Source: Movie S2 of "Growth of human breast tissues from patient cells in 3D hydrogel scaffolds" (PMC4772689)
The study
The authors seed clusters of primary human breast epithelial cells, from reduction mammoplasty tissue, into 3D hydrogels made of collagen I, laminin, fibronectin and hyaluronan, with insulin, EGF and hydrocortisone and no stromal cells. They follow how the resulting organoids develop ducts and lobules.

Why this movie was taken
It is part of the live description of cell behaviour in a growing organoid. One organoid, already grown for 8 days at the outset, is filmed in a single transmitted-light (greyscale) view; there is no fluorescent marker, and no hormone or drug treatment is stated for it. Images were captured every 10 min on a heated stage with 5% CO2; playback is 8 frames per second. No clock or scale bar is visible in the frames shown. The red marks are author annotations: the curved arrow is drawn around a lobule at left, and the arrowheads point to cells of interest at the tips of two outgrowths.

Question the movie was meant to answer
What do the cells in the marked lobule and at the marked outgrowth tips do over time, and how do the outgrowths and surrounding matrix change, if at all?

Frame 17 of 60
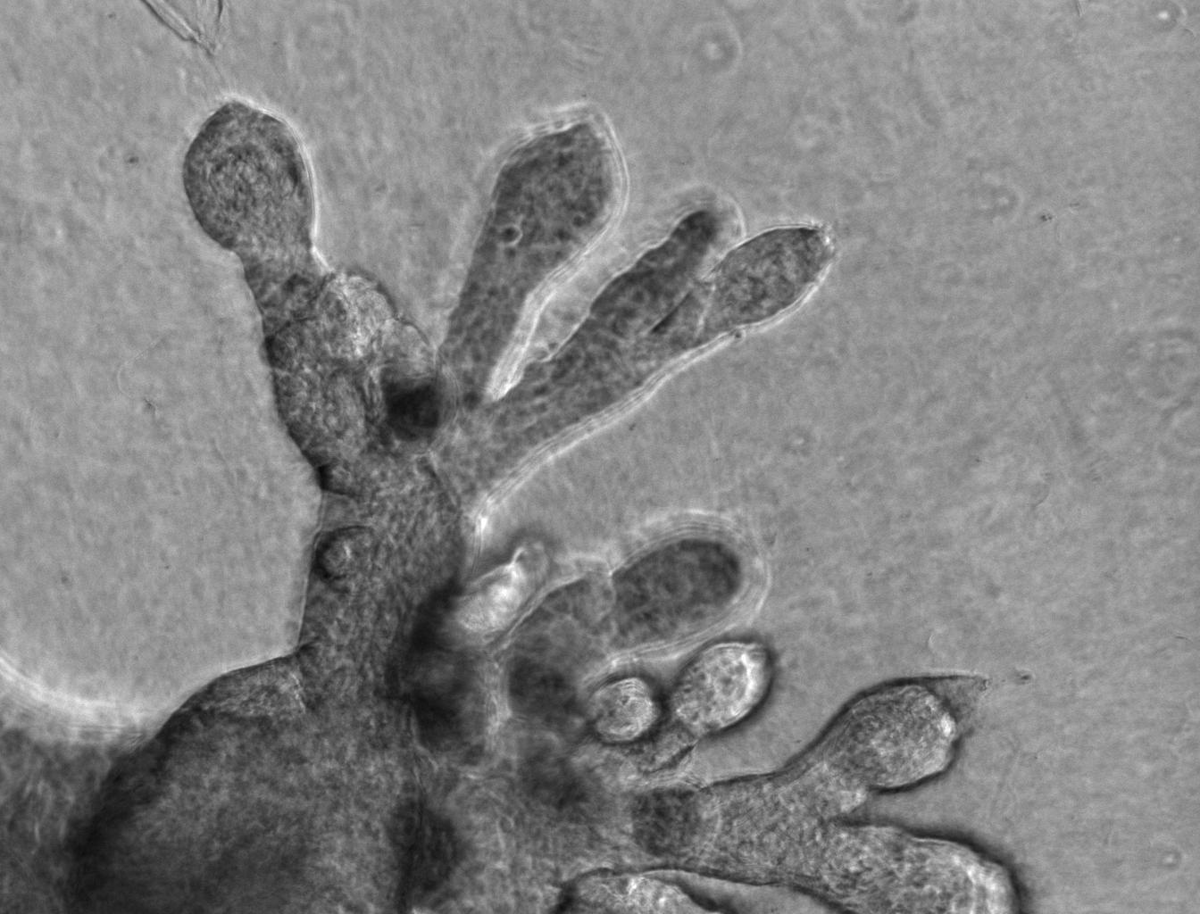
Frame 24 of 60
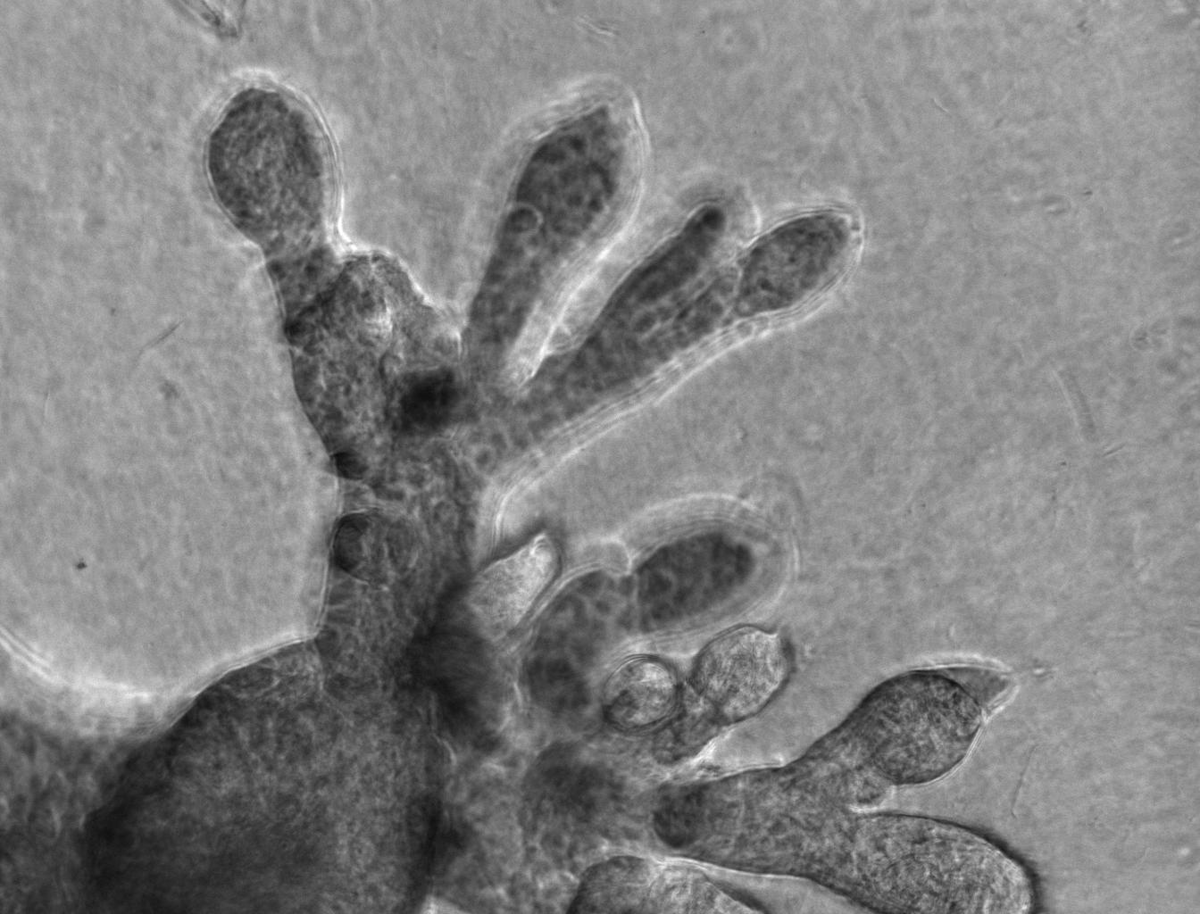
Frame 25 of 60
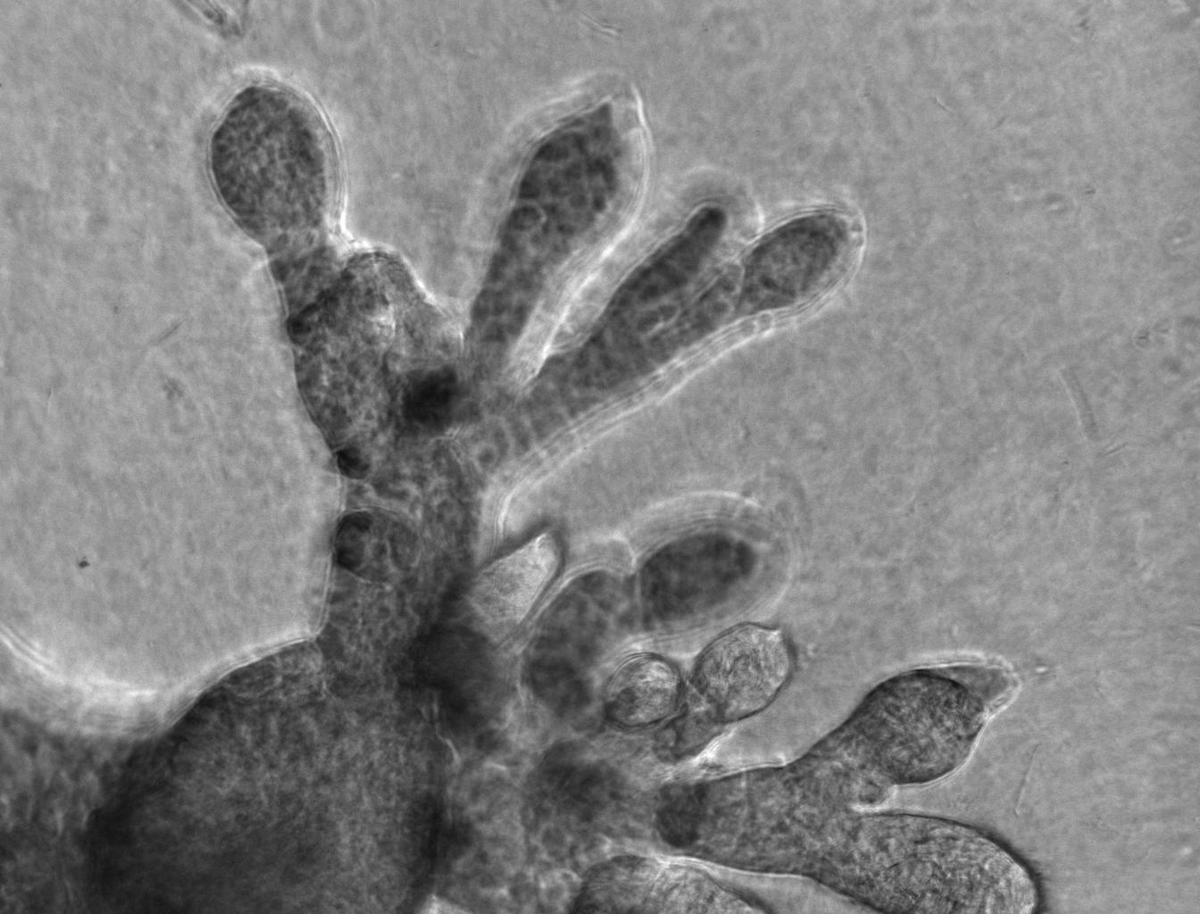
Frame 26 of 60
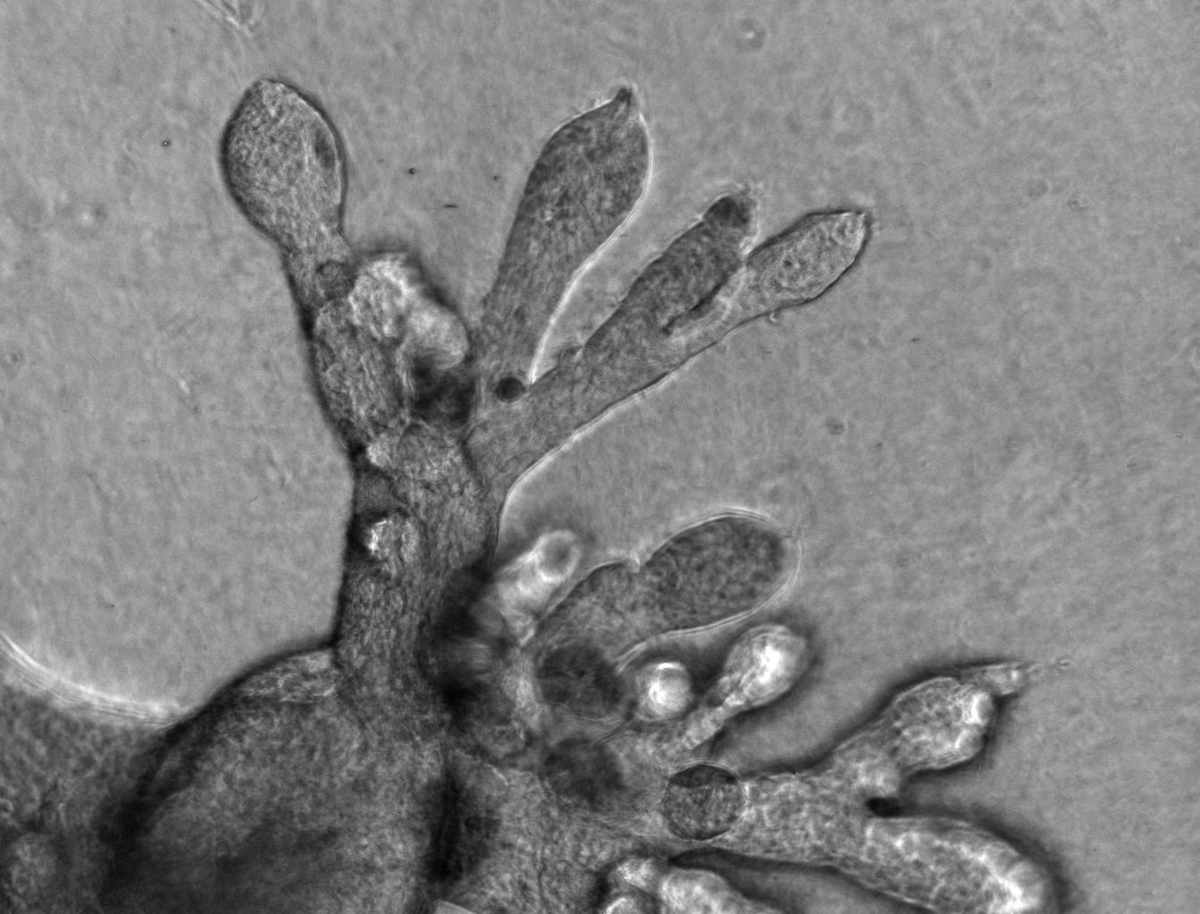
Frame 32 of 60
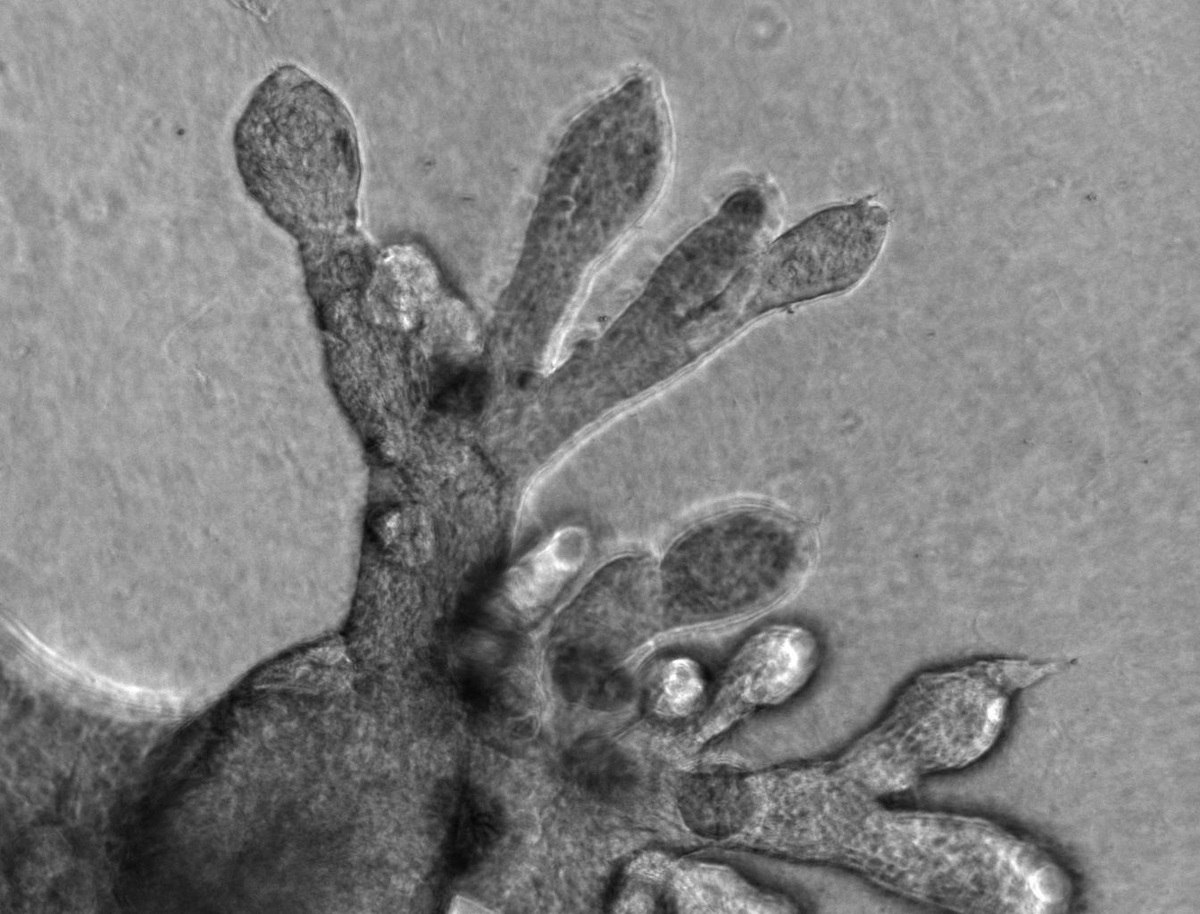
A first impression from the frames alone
Buds on one tree appear to turn in opposite senses. Seen (earlier notes): texture in the left lobule and middle outgrowth turns one way and the lower marked bud the other, while the gel does not turn. Inference: the turning sense is set in each bud, not by whole-sample tilt or one tissue-wide handedness. Opposite senses are hard to get from a rigid turn of the sample, although local focus gradients could contribute. Projection also matters: buds tilted toward and away from the viewer could share one sense about their own axes yet look opposite.

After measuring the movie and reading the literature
Two breast organoid buds churn in opposite directions
In one branching human breast organoid, for about four hours the image texture of one bud swirls counter-clockwise while that of another swirls clockwise, but a single flat view cannot show whether the two buds really turn in opposite senses about their own stalks, and mixed senses among such buds are already reported.

Whether two buds of one breast organoid turn in opposite senses about their own stalks cannot be settled here: that needs 3D tracking, and this is one greyscale plane of one organoid. What can be tested is the swirl seen on screen.

The movie is awkward. The first eight frames are frozen, the field drifts about 3 px per frame, and focus slides and is reset four times. After removing gel drift, I fitted texture flow in seven buds or outgrowths. Two keep one swirl sign through frames 17-40: the left lobule counter-clockwise by 1.2 to 1.9 degrees per frame, and the lower marked bud clockwise by 0.6 to 0.7. They are opposite in three of three segments. Gel stays within 0.07 and other tissue within about 0.4, so the left result is strong and the lower one modest. The method recovers imposed turns.

Several results count against the first reader. The middle outgrowth does not share the left lobule's sense: it is clockwise early, then near the tissue level. In frames 10-17 the lower bud is counter-clockwise too. Flow across the stalk, the quantity closest to turning about the stalk, has the same average sign in both buds in one analysis. In the lower bud it has no stable sign in another and differs between focal planes. In the left lobule it briefly prefers the opposite stream near frames 37-41.

Focus drift is unlikely to be the whole cause. Movie S6 films the same lower bud at the same times in another plane and shows it clockwise in four of four segments. In frames 48-58 focus still drifts, yet swirl in both buds is near zero and tissue texture becomes nearly as stable as gel. Cells seem to have slowed, for an unknown reason. No other organoid with rotating lobules was available, so there is no independent repeat.

Thus local circulation with differing projected senses is seen in two buds; the cause, the true handedness and any bud-by-bud rule are untested. Unknown tilt could make one shared sense look like two.

The source paper names the rotating lobule; I found no comparison between buds in the passages read or in Figs 2 and 4. The idea is largely in print: in human mammary organoids in collagen, 45% of 20 alveoli turned clockwise and 50% counter-clockwise, rarely reversing. What is left is one ambiguous sister pair, a new case of a known kind with low interest.

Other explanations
1. Projection: one shared sense about the stalks, buds tilted differently. For: swirl sign depends on tilt; T is + in both buds in frames 10-25 and 40-47. Against: lower-bud T is about 0 or negative in frames 26-40 and in parts of S6. Not excluded, about 0.4.
2. Focus drift through static structure. For: focus drifts in every segment; cross-stalk flow changes with focal plane. Against: blur alone gives no turn; no swirl in frames 48-58 despite drift; same lower-bud sign at another focus. Blur is only a partial stand-in for refocusing. About 0.1 as sole cause.
3. Whole-sample turn or tilt. Against: gel w within ±0.07 and opposite signs in two buds. Below 0.03.
4. Bud swinging, shape change or axial flow read as swirl. For: the middle outgrowth changes sign and flows mainly along its axis in frames 26-32. About 0.6 for the middle outgrowth, about 0.2 for the lower bud, less for the left lobule.

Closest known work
PMC10903482 (opened; human primary mammary organoids in floating collagen): alveoli rotate perpendicular to the branch axis with no prevailing chirality, 45% clockwise and 50% counter-clockwise of 20, reversal in 5%; branches of one organoid oscillate unsynchronised. Same: rotating end buds, both senses, axial motion in ducts. Differs: labelled nuclei, another matrix; the passages read do not pair sister alveoli of one tree. Left as new: one ambiguous sister pair.
PMC4772689 (source, opened in passages): one rotating lobule named.
PMC8115695 (found, not opened): collective back-and-forth motion in branches.
PMC4686989 (found, not opened): model of coherent rotation under confinement.

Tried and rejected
Larger windows with a median cross-stalk velocity gave the left lobule and the lower marked bud the same positive sign (+0.38±0.06 and +0.30±0.05 px/frame over the whole movie), which counts against opposite senses about the stalks, although bud displacement is mixed in. Kymographs showed crossing streaks in the left lobule and no clear single sense in the lower bud. Motion-compensated maps gave a clear cross-stalk preference mainly in the left lobule. In S6 other outgrowths have both signs (for example lower bud -0.77 to -0.97, lower right bulb +0.98 to +1.39 in early segments), but the lower right duct has a different sign in S2 for a different patch and focus, and bud positions were set by eye. The slowing toward frames 48-58 is seen in both fields and begins before the focus reset; its cause is unknown, possibly culture conditions, and was not pursued.

